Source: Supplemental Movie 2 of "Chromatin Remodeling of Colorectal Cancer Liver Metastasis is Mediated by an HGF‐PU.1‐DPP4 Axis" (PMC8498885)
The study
The authors compare primary colorectal tumours with liver metastases grown in mice from human cancer cells, and test what the surface peptidase DPP4, which can truncate neutrophil-attracting chemokines, does in the cancer cells.

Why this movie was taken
It is one of a pair of time-lapse films of mouse neutrophils co-cultured with human colorectal cancer cells (HT29 or CRC57; which one is not stated). One film has DPP4-knockout cancer cells, the other wild-type; by the supplement's numbering this is the wild-type film, but no label in the frames confirms it. Greyscale transmitted-light images, no fluorescent marker shown, single panel. The methods give 100 neutrophils per tumour cell and an ImageXpress Pico imager. The printed clock runs from 1 to 19 hours over 19 frames, about one hour apart. No scale bar is seen. A white arrow in the last frame is not explained.

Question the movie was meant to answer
How do neutrophils and cancer cells of this genotype behave towards each other during co-culture, and what becomes of the cancer cells?

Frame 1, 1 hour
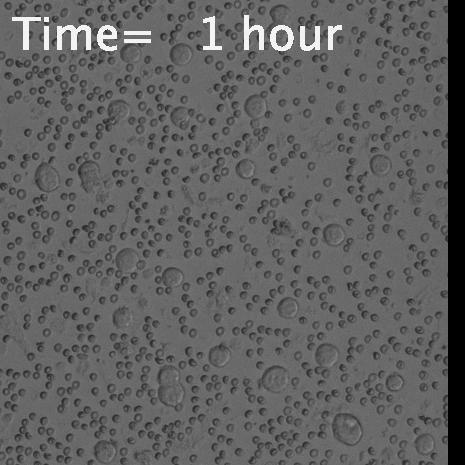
This co-culture pairs human colorectal cancer cells, the two dozen or so large round cells, with mouse neutrophils, the hundreds of small cells around them. Neutrophils normally sense chemokines such as the CXCR2 ligands, polarise, crawl up the gradient and can attack a target with oxidants, granule proteases or extracellular DNA traps. DPP4 on the cancer cell surface clips two residues from the N-terminus of susceptible chemokines, which can weaken their signal. That effect is not general: among CXCR2 ligands, one review lists clipping of CXCL6 as without effect and that of CXCL2 as of unknown effect (PMC8428238). If this is the wild-type film, as the numbering suggests, clipping should be possible, and the test is whether neutrophils still gather on the cancer cells and whether those cells survive.

At 1 hour the neutrophils show little sign of a directed response: most are round rather than elongated, and they lie scattered, with only a few touching any cancer cell and no consistent ring around them. Most cancer cells have smooth, intact outlines and remain rounded, probably because they were recently seeded and have not spread. One touching pair could be a recent division or simply two adherent cells. A few cancer cells look irregular or granular, and patches of debris lie between cells, so some damage probably predates any neutrophil attack. One still frame cannot show whether the neutrophils are crawling.

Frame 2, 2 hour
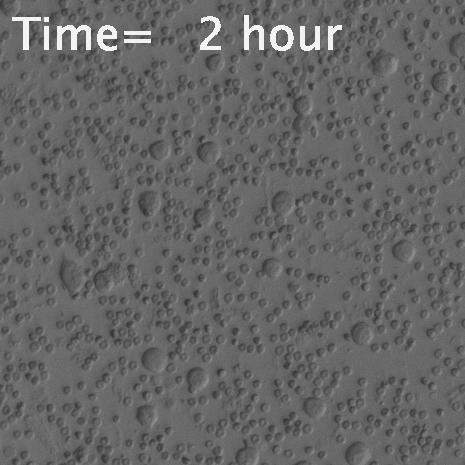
Little has changed between the two populations: the neutrophils have not mounted a visible mass response, and most cancer cells stay intact. The whole field has shifted, so cancer cells leaving or entering view are not dying or arriving. The recognisable ones keep nearly the same spacing, which fits cells settled on the dish. One has changed shape from a rounded oval to an angular body with pointed ends, probably because integrin adhesions and actin have begun to spread it. Its irregular neighbour now lies against granular material, perhaps debris or a damaged cell.

Neutrophils remain mostly round and scattered. A few touch cancer cells, but at this density chance contacts are expected, and no cancer cell is ringed. That is compatible with weak chemokine signalling, but also with neutrophils that are not yet activated. An hour between frames is too long to track individual neutrophils, so crawling between frames cannot be excluded.

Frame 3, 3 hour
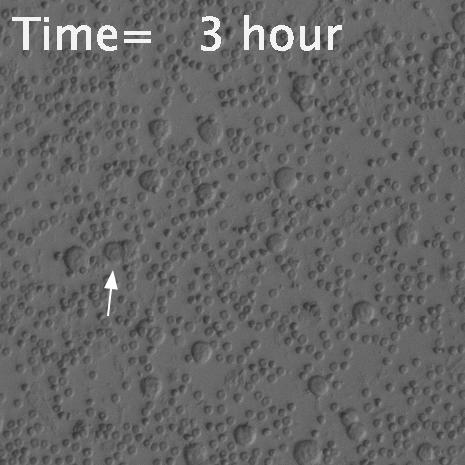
Some cancer cells are now changing, while most stay rounded and intact and the neutrophils mount no mass response. Near the lower edge, one large smooth cell has been replaced by two touching, similar, smaller round cells, which best fits mitosis, although the division itself fell between frames. A second smooth cell, below the arrowed one, gives way to a smaller granular body beside a dark crescent-shaped one. That could also be division, but its uneven look leaves blebbing or early death possible.

The angular cell has rounded up again, so the spreading I proposed was at most transient. Several neutrophils touch its rim. The arrowed cell beside it has become flatter, fainter and more angular against its granular neighbour, perhaps through spreading or loss of integrity. The arrow's meaning is not given.

Elsewhere neutrophils remain mostly round and scattered. A few contacts do not establish chemotaxis or killing, and nothing here yet ties the cancer-cell changes to neutrophil attack.

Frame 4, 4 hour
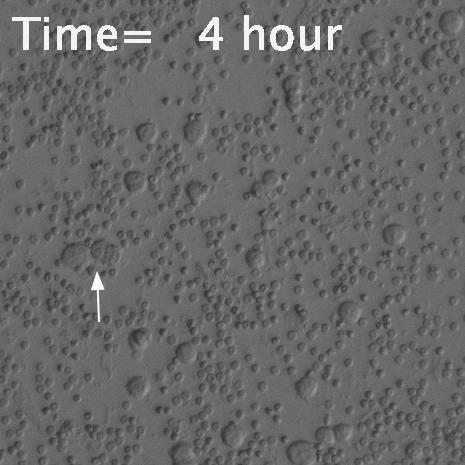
The arrowed cancer cell and its larger neighbour have come into contact, while neutrophils still mount no mass response. After allowing for the field shift, the neighbour moved about half a cell width and broadened against a largely stationary partner. Cell motility and cadherin adhesion could draw them together, but passive sliding is possible. The arrowed cell and its granular companion now form one coarsely granular mass with several neutrophils at its edges. That could reflect blebbing, debris or neutrophils lying over it, so local contact is clear but killing is not.

Near the centre, a large smooth cell is replaced by a smaller, smooth round body joined to a darker lump, with neutrophils beside them. That could be a division with one daughter partly covered, or damage; this frame cannot decide. The two daughter-like cells near the lower edge remain intact and have rotated side by side, supporting mitosis. Some cells have shifted independently, so I overstated how firmly they had settled. Most neutrophils remain round, though bare patches have begun to open between them.

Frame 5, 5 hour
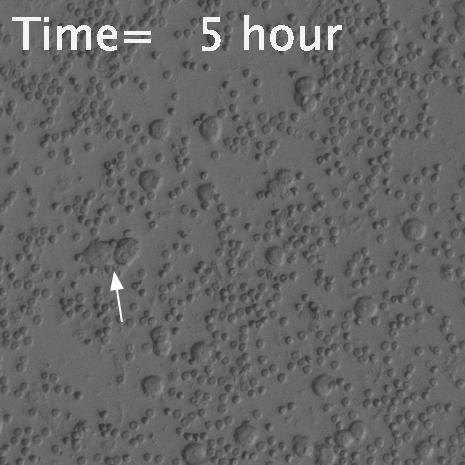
The cancer cells are still actively remodelling and probably dividing, and the neutrophils still show no mass response. In the arrowed pair the larger cell has flattened into an angular body with a pointed end that reaches a neutrophil, most likely adhesion-driven spreading. Its partner, previously merged with granular material, is now one compact oval with a clear rim. That weakens my suggestion of blebbing or lost integrity there: the cell probably rounded up, or neutrophils and debris moved off it. Several neutrophils stay at the pair's edges, without a visible break in either cell.

The cell below this pair, previously granular beside a dark crescent, is now two touching rounded lobes, so division is more likely, although a large bleb remains possible. At the lower edge, one large round cell is replaced by two smaller bodies flanking its expected position, another probable mitosis beside the pair formed at 3 hours, which persists. The central changed cell still has two joined parts, the lower one granular, so division remains possible alongside damage. The neutrophils are becoming unevenly spread, in loose groups with bare patches between them, but the groups are not centred on cancer cells.

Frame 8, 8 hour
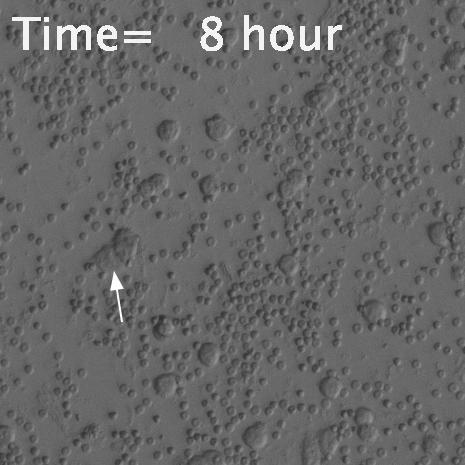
The cancer cells are increasingly adhering, spreading and dividing, while one of them has begun to collect neutrophils. The arrowed pair first merged in outline, then flattened into a joined, angular patch, as expected if integrin adhesions spread both cells and cadherins hold them together; fusion cannot be inferred. The two cells formed at the lower edge at 5 hours have also flattened, as living daughters might. Above the arrowed pair, a single round cell became two touching lobes after 6 hours, probably by mitosis.

The central granular cell now shows two rounded, clearly rimmed lobes, which favours division over degeneration. The two-lobed cell below the arrowed pair became one strongly shaded sphere at 6 and 7 hours: either it never completed division or one daughter lies over the other. By 8 hours its outline is uneven, with several neutrophils against it, so damage or overlying neutrophils are both possible.

Near the right edge, a smooth round cell with one or two neutrophils close by at 6 hours has several packed along one side by 8 hours, without a break in its outline. Elsewhere most neutrophils stay round, and their loose groups do not centre on cancer cells. Killing is not evident.

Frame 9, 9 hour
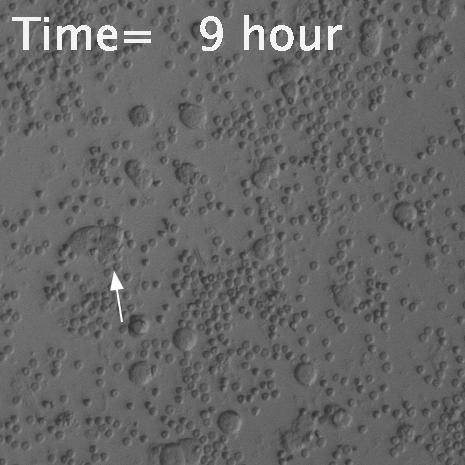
The arrowed cancer cells are spreading as an adherent pair: the left cell has advanced a broad, smoothly curved margin, as expected when actin polymerisation drives a lamellipodium over new integrin adhesions. A line now separates the partners, which favours two cells joined at a junction over fusion, though the junction's molecules are not shown. Several neutrophils touch the pair, with no visible break in either cell.

The two-lobed cell above them has turned by roughly a quarter and moved away from a neutrophil group. That group keeps its place and loses most of its contact, so proximity did not become pursuit here. To the right of centre, a previously round cell has flattened into a faint angular body, probably by spreading, although lost integrity is possible. The flattened cells near the lower edge now look smaller and granular with neutrophils against them; retraction, damage or overlying neutrophils could explain this. Most neutrophils remain round and scattered, without a mass response.

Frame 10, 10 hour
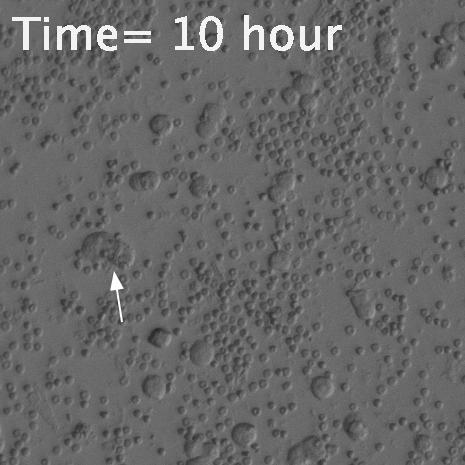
The cancer cells keep remodelling and probably dividing. In the upper left, a large round cell has become two touching lobes of similar size, best explained by mitosis completed between frames. The arrowed pair has drawn in its broad left margin and become more compact, so that lamellipodial advance was reversible, probably because actomyosin contraction outpaced adhesion. Its right partner looks granular, from its own surface changes or from neutrophils lying over it.

The faint cell right of centre is now a well-rimmed wedge with pointed corners, favouring polarised spreading over lost integrity. The two-lobed cell above the arrowed pair has turned again and shifted back toward the neutrophil group, so its earlier departure was not sustained.

Near the right edge, what is probably the same round cell has moved about two cell widths with neutrophils at its rim. That suggests local attachment, though new contacts could replace old ones. Most neutrophils remain round and scattered, and no killing is evident.

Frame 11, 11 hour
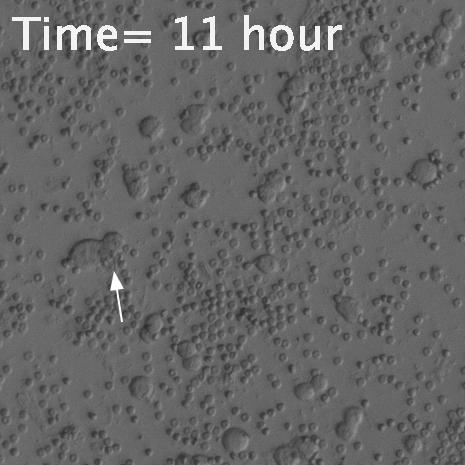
The cancer cells are proliferating as well as remodelling. Below the centre and to its right, two previously single, round cells now each consist of two touching lobes of similar size, and a third, below the arrowed pair, is probably doing the same. Mitosis between frames is the best explanation, although the daughters need to persist. Toward the lower right, the pair formed at 3 hours lies side by side again; at 9 and 10 hours one daughter had overlapped the other as two offset discs. That persistence strengthens mitosis there.

In the arrowed pair, the left cell has again spread a broad, smooth margin, so protrusion and retraction alternate. Its partner has rounded up at the top with a clear rim, while its lower side stays granular with neutrophils against it. The wedge right of centre has become blunter, so its polarity was short-lived.

The round cell near the right edge kept its place relative to its surroundings, yet more neutrophils now line its rim. This is the clearest local accumulation so far, probably by adhesion or short-range attraction, but its outline is intact. Most neutrophils remain round and scattered.

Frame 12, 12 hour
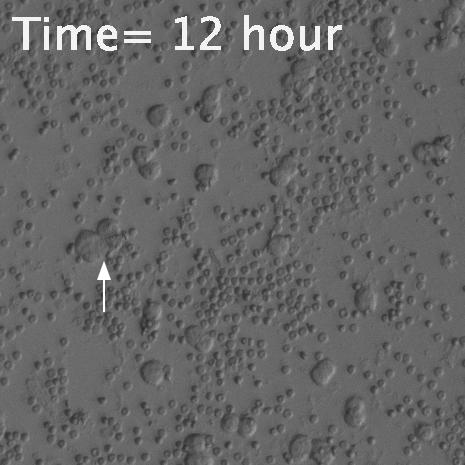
The cancer cells are still dividing, and one now looks changed where neutrophils had gathered. Near the right edge, the round cell lined by neutrophils at 11 hours has lost its single smooth outline: a smaller smooth body remains, joined to a lumpy mass with neutrophils clustered on that side. Neutrophil damage or blebbing is possible, but so is division with neutrophils covering one daughter, so killing is not established.

Near the lower edge, a large smooth cell has given way to two touching, smaller, equal cells, the pattern expected of mitosis. Of the three candidate divisions at 11 hours, the one below the centre still shows paired lobes, the one to its right is now a single oval, which weakens division there, and the one below the arrowed pair has a granular lower end. The older lower-right pair remains two-lobed.

In the arrowed pair, the left cell has retracted its broad margin again, while neutrophils remain against its partner. Most neutrophils are still round and scattered, so any response is local.

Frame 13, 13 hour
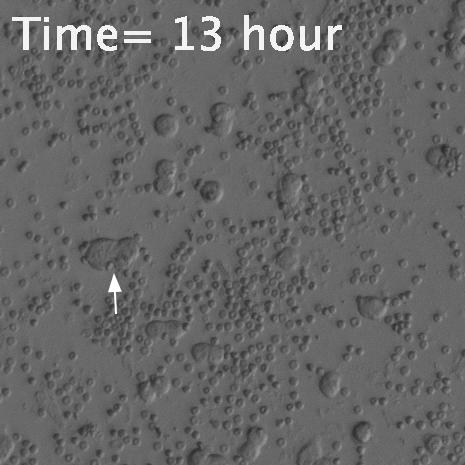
The cancer cells are in another round of adhesion and spreading, and these shape changes argue against damage at several neutrophil contacts. In the arrowed pair, the right partner has flattened beside its neighbour, and the two share a broad, continuous margin. Its granular side has largely cleared, so that texture probably came from overlying neutrophils rather than injury. The cell below them has stretched from an upright body with a granular end into a flat, elongated one, and an oval cell to the right is now angular, both consistent with actin-driven spreading.

Near the lower edge, the two equal cells persist and have rotated as a pair, supporting mitosis. A round cell to their upper left is now two-lobed, another probable division, and the cell below the centre that became two-lobed at 11 hours shows a line between its halves. Toward the lower right, the long-lived pair now looks like one strongly shaded sphere; as at 9 and 10 hours, one daughter probably lies over the other, though re-merging after incomplete division is possible.

Near the right edge, neutrophils still crowd one side of the altered cell, while its smooth part remains intact. Elsewhere most neutrophils stay round and scattered.

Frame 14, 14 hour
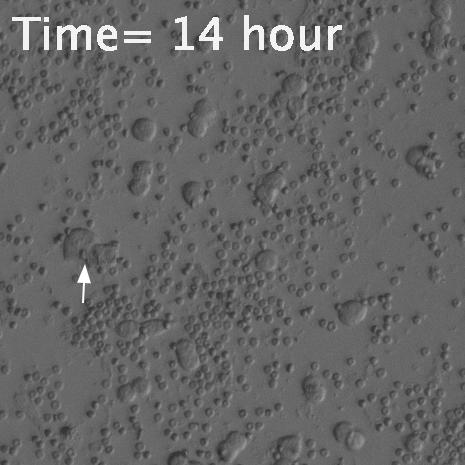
The cancer cells keep remaking contacts and shape, and neutrophils still touch them without an established kill. In the arrowed pair the broad shared margin is lost: the left cell has moved away from its partner, leaving a notch, while the right one is now a flat, faint, square-cornered body. Renewed contraction probably loosened the junction while adhesions held the right cell's corners, though damage to that cell is possible.

The elongated cell below them now has a rounded part and a tapered part, from division or constriction. Toward the lower right, the sphere again shows two discs, one partly over the other, which supports stacked daughters. The pair that appeared to the upper left of the lower-edge division at 13 hours also persists, favouring a completed mitosis.

The angular cell on the right has rounded up. A central cell has lost the dark body over its surface, and a neutrophil sits at its edge, which fits an overlying neutrophil. Near the right edge, neutrophils still crowd the altered cell beside its smooth part. Most others remain round and scattered.

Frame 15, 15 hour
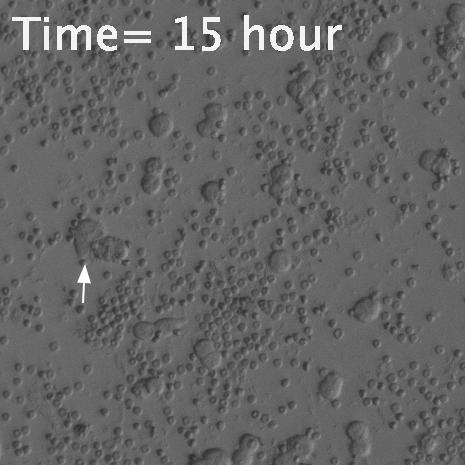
The cancer cells are still dividing and surviving close to neutrophils. Below the centre, the cell that became two-lobed at 11 hours, now elongated among many neutrophils, has a thin boundary between two rounded halves, as expected after cytokinesis. In the upper centre, the group that showed three bodies at 10 hours now has about four lobes. It may have gained one by division, but unstacking of overlapping cells or blebbing could look the same.

Near the right edge, the lumpy side of the neutrophil-crowded cell now shows a second rounded body with a clear rim beside the smooth one. This favours my 12-hour alternative, a daughter cell partly covered by neutrophils, over killing. The lower-right pair now lies end to end, with both daughters smooth and similar in size.

In the arrowed pair, the left cell has tapered, while its partner has lost its square corners and become a coarsely granular oval. Detachment and rounding, blebbing or overlying neutrophils are all possible. Neutrophils line one side of a round cell near the centre, but most remain scattered.

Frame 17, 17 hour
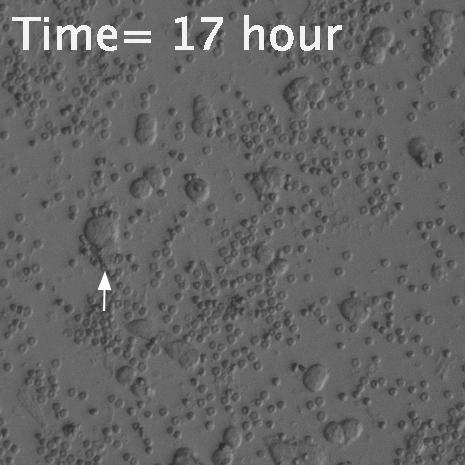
Neutrophils now line more of the arrowed cancer-cell pair, but most stay round and scattered. The pair has lost its separate granular partner: at 16 hours the two were pressed together with small cells along their lower side, and at 17 hours one large, smooth body tapers into a faint tail. The partner may have slipped beneath, joined the outline or broken down, so this is a candidate loss, not an established kill.

Cancer cells elsewhere still proliferate. Just right of the centre, a cell that had stayed single and round through 16 hours is now two smaller touching bodies of similar size, although many neutrophils lie around it; mitosis between frames is the best explanation. Above the arrowed pair, a round cell became two lobes and then a capsule with a faint cross-line, probably mitosis with daughters pressed together. The lower-right pair persists and has rotated. Below centre, cells have flattened into angular shapes, probably by adhesion-driven spreading.

The neutrophil-lined round cell near the centre is intact, with a neutrophil-sized body over or inside it. Near the right edge, the second rounded body is no longer distinct and fewer neutrophils remain, so my daughter-cell reading is less secure; overlap or damage could explain this.

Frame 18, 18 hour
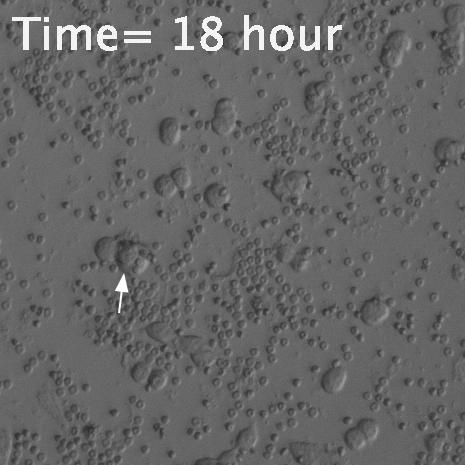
The arrowed cancer cells are separating into distinct bodies again, so the loss of the partner I suspected at 17 hours was probably overlap or a merged outline. The left cell is smooth and round, having lost its tapered tail, probably through actomyosin contraction. Its partner is a coarse, lobed mass with small, neutrophil-sized bodies on or against it; overlying neutrophils, blebbing or early death could all produce this, so a kill is still not established.

Near the right edge, two rounded lobes show again in the neutrophil-contacted cell, favouring daughter cells over damage, although the field edge cuts the outer one. Near the centre, the small body on the intact round cell has shifted toward its rim, as a neutrophil crawling over it might, though movement inside or replacement is possible.

The pairs above the arrowed cells, at the lower right and at the lower left persist, supporting division, and the two bodies newly formed right of the centre remain, now fainter and probably flatter. The capsule has lost its cross-line, weakening division there. Most neutrophils remain round and scattered.

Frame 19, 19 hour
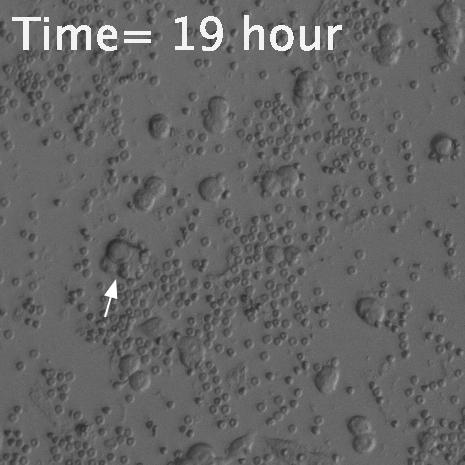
The cancer cells end the film still changing shape and mostly intact, while local neutrophil contact persists without an established kill. In the arrowed cluster, a smooth round cell now sits where the coarse mass was, with a crescent-shaped lobe beside it and granular, neutrophil-sized bodies below. The left cell may have slid over its partner, or the partner rounded up, so damage is possible but unresolved.

Near the centre, the round cell's surface is clear and a small body sits at its rim, favouring an overlying neutrophil over an engulfed one. Just right of the centre, the two bodies formed at 17 hours are round and side by side, supporting mitosis among many neutrophils. The pairs above the arrowed cluster, at the lower left and at the lower right also persist. The former capsule is a single round cell again, so its division was probably incomplete or its daughters overlap. Near the right edge, the two lobes have become one shaded sphere edged by neutrophils. One daughter may lie over the other, as happened in the lower-right pair, but a single cell cannot be excluded.

Most neutrophils remain round and away from cancer cells. This fits weak recruitment or poor activation, and nothing within this film ties it to DPP4.

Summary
Human cancer cells and mouse neutrophils share a dish. Neutrophils can follow chemokines, adhere and kill; DPP4 on cancer cells can clip some chemokines and weaken that call. At 1 hour the neutrophils were round and scattered, and most cancer cells were smooth and rounded. From 3 hours, single cancer cells became touching pairs. Mitosis is the best explanation for at least five that were still pairs at 19 hours: lower right (from 3 hours), above the arrowed cells (7), upper left of centre (10), lower left (13) and just right of the centre (17). The lower-right daughters sometimes lay one over the other and looked like a single sphere, so some apparent reversions elsewhere may be overlap. An exact division count is not possible.

The arrowed pair came into contact by 4 hours. It then spread and retracted repeatedly, probably through alternating actin protrusion and actomyosin contraction, with the broad margin present at 9, 11 and 13 hours and reduced or lost at 10, 12 and 14. Neutrophils touched it throughout. At the right edge, neutrophils packed one side of a round cell by 8 hours, stayed on its rim as it moved about two cell widths by 10, lined it at 11, crowded its altered side at 12–14 and still edged a sphere at 19. Most other neutrophils stayed round.

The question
Partly answered. Neutrophils mostly ignored the cancer cells: no mass recruitment appeared by 19 hours, and contact stayed local (right edge from 8 hours; arrowed cluster throughout, most at 16–19 hours). Most cancer cells stayed intact, changed shape and kept dividing, even among neutrophils. No kill is established, because suspected damage often resolved into division, overlap, rounding or overlying neutrophils; the arrowed cluster at 19 hours remains uncertain.

Most neutrophils changed place between hourly frames: only about 20% of positions at 5 hours and 30% at 18 hours were still occupied an hour later, against 7% expected by chance. Lack of gathering is therefore not because they were all stuck, although crawling cannot be told from passive displacement. Without a death marker, early death could be missed. In the companion film, numbered as the knockout, most cancer cells also lack neutrophil rings, but arrowed cells become lobed and seem to break up in its last two frames, which is not clear for any cell here. That difference fits more damage without DPP4, but one field per genotype cannot establish it. Clipping does not weaken every CXCR2 ligand: for CXCL6 a review lists no effect (PMC8428238).

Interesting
1. Neutrophil contact was selective and persistent: the right-edge cell kept neutrophils from about 7 to 19 hours, even while moving, when similar cells had few. It may release more chemokine, carry less DPP4 or display stress ligands or adhesion molecules. I am confident of the contact, not the cause. Staining for DPP4 and chemokines, with a CXCR2 blocker and minute-scale imaging, would test this.

2. At 19 hours a round cell in the arrowed cluster is bordered by a crescent-shaped cell. One cancer cell may be enclosing another (entosis), but stacking is at least as plausible, since the lower-right pair stacked and came apart again; confidence is low. Confocal imaging of membrane-labelled cells, with and without ROCK inhibition, would distinguish them.

3. Neutrophils became patchy early: the variability of their local counts roughly doubled between 3 and 6 hours, then levelled off, in groups that do not centre on cancer cells. Neutrophil-to-neutrophil signalling such as LTB4 drives clustering in swarms (PMC7372224), but settling or passive adhesion could also do it. Steady fluid drift is less likely, as no common direction of movement was found. The companion film becomes patchy too, so this need not depend on DPP4. Neutrophil-only wells, LTB4-receptor blockade and viability dyes would help.

